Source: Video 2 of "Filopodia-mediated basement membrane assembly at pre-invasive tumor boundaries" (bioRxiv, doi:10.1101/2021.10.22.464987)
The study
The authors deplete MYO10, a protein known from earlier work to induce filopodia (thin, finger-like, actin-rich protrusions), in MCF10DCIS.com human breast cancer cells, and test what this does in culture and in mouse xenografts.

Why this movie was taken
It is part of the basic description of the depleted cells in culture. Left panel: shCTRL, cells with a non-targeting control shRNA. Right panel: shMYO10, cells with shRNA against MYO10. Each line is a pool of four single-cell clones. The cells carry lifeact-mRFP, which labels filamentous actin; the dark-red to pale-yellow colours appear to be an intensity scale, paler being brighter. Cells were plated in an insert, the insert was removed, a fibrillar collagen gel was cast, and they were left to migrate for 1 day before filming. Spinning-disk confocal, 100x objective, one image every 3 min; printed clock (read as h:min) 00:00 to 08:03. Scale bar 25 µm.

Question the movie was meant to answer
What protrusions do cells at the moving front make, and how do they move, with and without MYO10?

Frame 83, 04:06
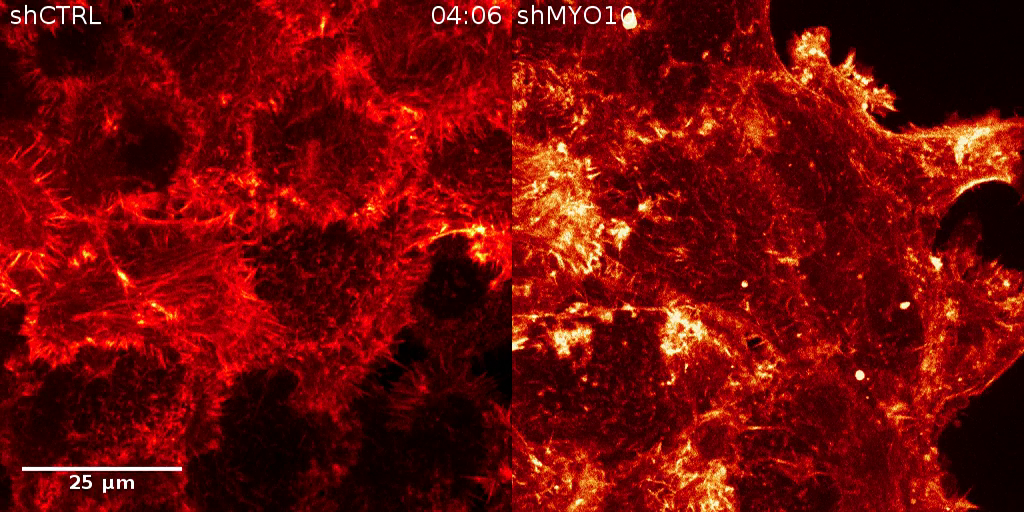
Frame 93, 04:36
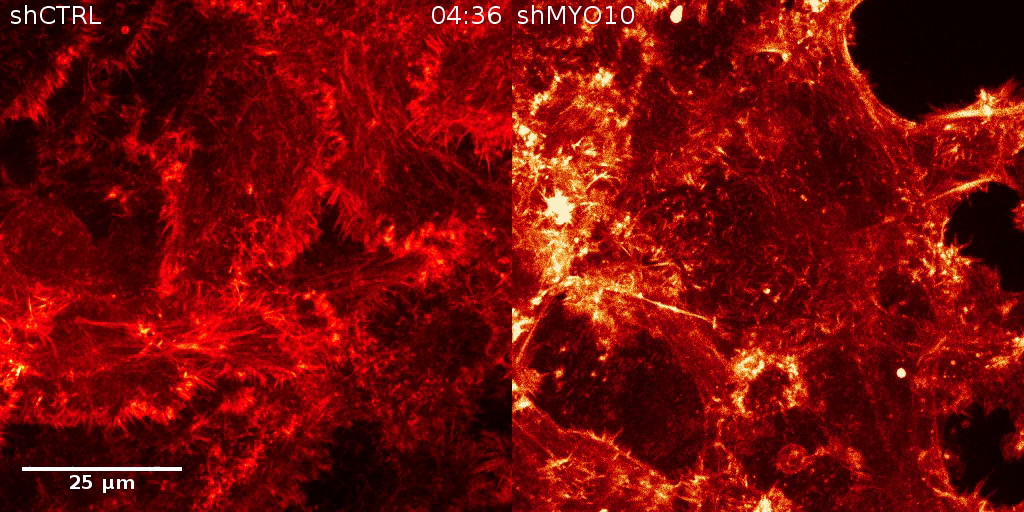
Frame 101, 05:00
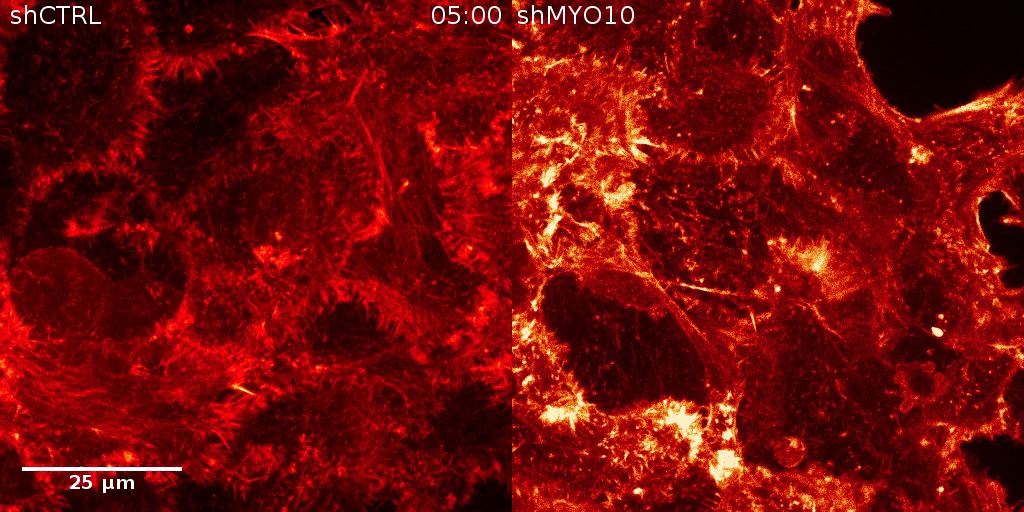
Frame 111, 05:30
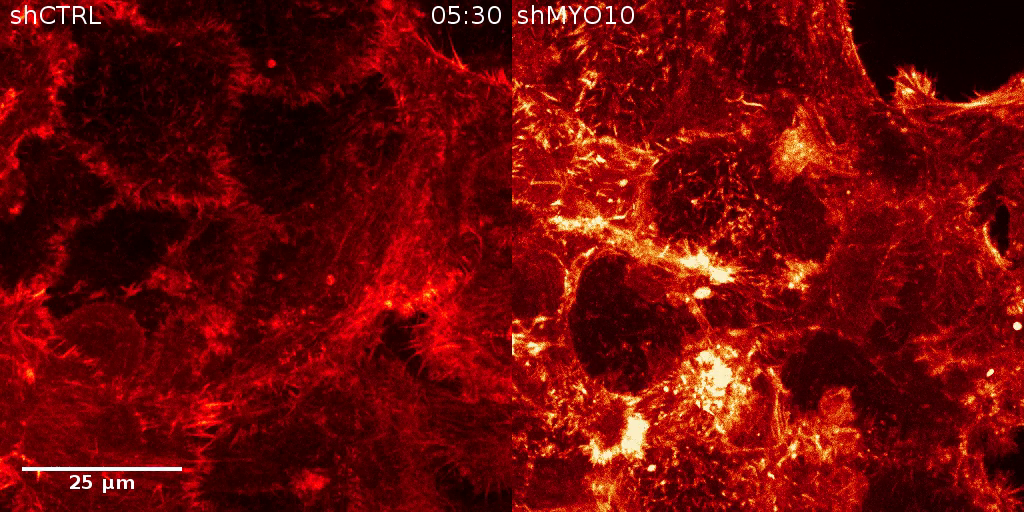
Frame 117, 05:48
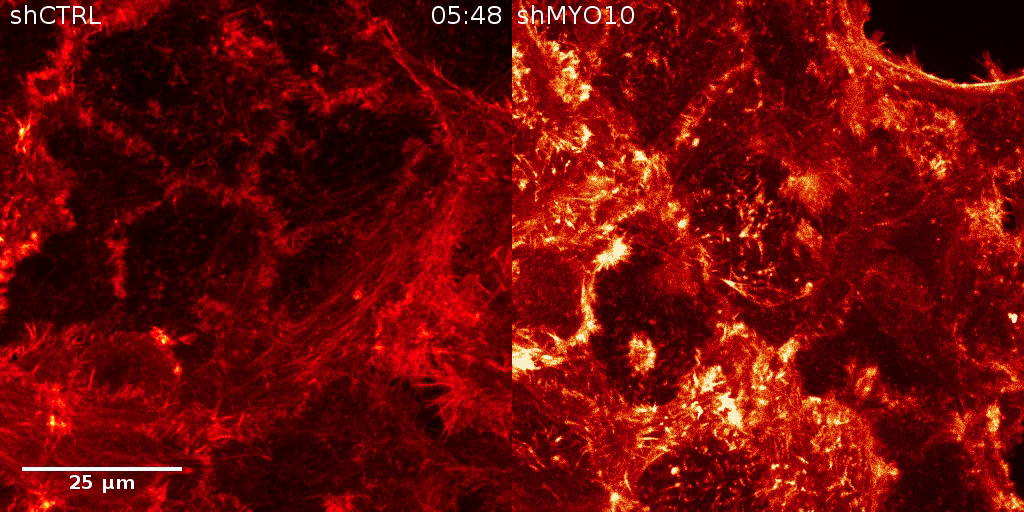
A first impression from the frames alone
Stepwise advance: lobes extend from a concave arc, then a new smooth arc forms farther forward. Seen: three times (about 04:00–04:36, 05:30–05:48, 06:03–06:33) spiky lobes grow from the arc, and a bundled smooth arc then lies 3–12 µm ahead. The last step leaves small dark pockets behind. Inference: the edge may move like a ratchet, with lobes making new anchor points and a contractile bundle reassembling between them, instead of by continuous protrusion. The control front advanced without such long pauses while it was in view. The mechanism cannot be read from lifeact.

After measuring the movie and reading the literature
Cell-sheet edge advances in steps behind spiky lobes
In the single filmed MYO10-depleted field, one scalloped stretch of the cell-sheet edge stood still for up to about 80 minutes and then leapt forward four times, each time with a spiky lobe, and a smooth actin-rich edge clearly re-formed ahead after two of the three leaps examined; one field per condition cannot tie this to the loss of MYO10.

Said first: there is one depleted and one control field at this resolution, no adhesion or myosin signal, and no speed-matched control. Cause and mechanism cannot be tested here.

The first reader saw a scalloped edge of MYO10-depleted breast cancer cells move in steps, each begun by spiky lobes and ended by a new smooth arc. The pixels bear out the movement. On a reference line through the arc the edge stands at 16, about 24, 29 and 37 µm and then jumps by about 10 µm. The longest stop, frames 83-110, lasts 81 min with 1.1 µm of movement. A lobe is present at four of four jumps. Of the three named episodes, two end in a smooth bundled edge farther ahead; the third leaves the field still spiky, and its dark pocket closes by frame 133. The long stop does not hold along the whole arc: stays on eight parallel lines range from 5 to 30 frames.

In two of three episodes the old arc remains as a bundle inside the sheet after a new margin has formed. Tissue behind seems to move on at a median of about 3-5 µm/h while the edge halts, though this tracking is noisy. Some lobes are withdrawn, and on other lines the arc creeps. 'Ratchet' thus describes the movement loosely; anchoring and contraction are untested. The second step looks partly like filling of a corner between two cell edges.

The comparison with control is weak and mixed. Increments above 2 µm are of similar size (4.1 against 3.5 µm) and 4.6 times rarer. Yet the control has no stay above 24 min in 21 lines, and its advance is spread more evenly over time (0.32 against a median 0.88 on the early depleted front). It also moves about five times faster than that front. In Video 3 a slower all-control edge has stops of median 130 min, at coarse resolution, and a bundle with lobes in front is visible in the control. Long stops are therefore not confined to depleted cells.

The source paper says only that depleted cells switch to lamellipodia-driven migration; Figs 1 and S1 do not show the steps. Cables at concave edges are established, and a protruding front turning into a cable has been filmed during cell extrusion. This is one instance of a known kind. Kymographs of many speed-matched edges, counting lobe launch and survival, would test the rest.

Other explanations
These are not mutually exclusive. 
1. The depleted edge takes similar steps less often (about 50%). For: increments above 2 µm per frame average 4.1 µm on the arc (9 lines at most) and 3.9 µm on the early depleted front (12 lines), against 3.5 µm in control (21 lines); they carry 67, 68 and 71% of the advance; rate 1.24, 1.13 and 5.68/h. Against: the control's mean speed of 28 µm/h is already 1.4 µm per frame, which inflates its count; frames without advance are 79 and 84% against 32%; the top tenth of intervals carries 0.71-0.90 on six arc lines (0.43 and 1.00 on the other two) and a median 0.88 on the early front, against 0.32 in control. These favour truly burstier motion, though 3 min sampling blurs a fast edge. Lines are neighbouring samples of one edge, not replicates. 
2. Corner filling between two cells or arms (about 35% for the second step). For: at frame 110 the lobe starts at the corner, and the right part of the new arc is the existing arm bundle. Against: the lobes of the other two episodes grow from the arc itself. 
3. Local collagen or substrate sets the pauses (about 20%); the gel is invisible. 
4. Purse-string contraction is the motor (about 10%). Against: the edge barely moves at frames 83-110 and 113-124 while bundled. For: slow arc creep on other lines. 
5. Drift, focus or dropped frames (under 3%): jumps are local, no spike in frame differences. 
6. Minute-scale lamellipodial contraction cycles (under 5%): published excursions are about 1.3 µm over about half a minute; 3 min frames could not show these.

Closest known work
Nearest opened: PMC7810754, MDCK cell extrusion: lamellipodia come before and orient cables, and a protruding front 'converted into actin cable' at the patch edge. Same: protrusion first, cable after. Differs: neighbours of a dying cell, no repeated steps at a free edge. What is left as new is only this instance: repeated lobe-then-bundle steps with long stops at the free edge of a MYO10-depleted breast cancer sheet, in one field. 
Also opened: PMC10482382, cables at concave and adhesions at convex edges of MDCK colonies, no cycling. PMC4309897, gaps over non-adherent areas close non-linearly and with fluctuations, without lamellipodia. PMC4167701, fast lamellipodial cycles and edge-parallel actin in single fibroblasts. PMC13754217, spinal zippering with cables and protrusions. PMC12527913 (keywords only; abstract), curvature-dependent crawling or purse string. 
Not opened: PMC3646481 (Burnette 2011, 'A role for actin arcs in the leading-edge advance of migrating cells', by title perhaps the nearest mechanism) and PMC6456019 (Chen 2019, migration mode switching), both outside the open collection. PMC12495483 (abstract only): MYO10 knockdown impairs HeLa and COS7 wound migration.

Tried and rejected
Stepping as a feature of depleted cells only: not supported. In Video 3 (1 field per panel) the all-control edge, moving 6.1 µm/h, has longest stays of median 130 min (39 columns; interquartile range 100-160, maximum 320); the control-green mixed panel 90 min at 12.0 µm/h (44 columns), the MYO10-green mixed panel 90 min at 7.0 µm/h (47 columns); a check. Limits: 10 min frames, 1.63 µm pixels, a tolerance of 3.3 µm, columns not independent, and I relied on the authors' drawn edge without overlaying my trace. 
In Video 2, however, control stays are short: median 5, maximum 8 frames over 21 lines, against median 14, maximum 18 on the early depleted front and up to 30 on the arc. This goes against my reading, but the control moves 28.3 against 5.7 µm/h (early front) and 1.4-14.1 µm/h (arc lines). Divided by the stay expected at constant speed (1.4 frames for control, 7 for the early front, about 5 for a typical arc line; my arithmetic) the stays are about 3.5, 2 and 4-6 times longer, so there is no consistent difference. 
Discarded: false spikes where lines cross the two arms at frames 50-72; flow during the jump (3-4 frame pairs, with opposite signs at different depths); old-arc ridge tracking after frame 127, where it lost the ridge (before that it crept from 34.2 to 37.0 µm). The first statistics script crashed before its control part and was rerun. All ten literature searches were used; a missing hit is weak evidence.

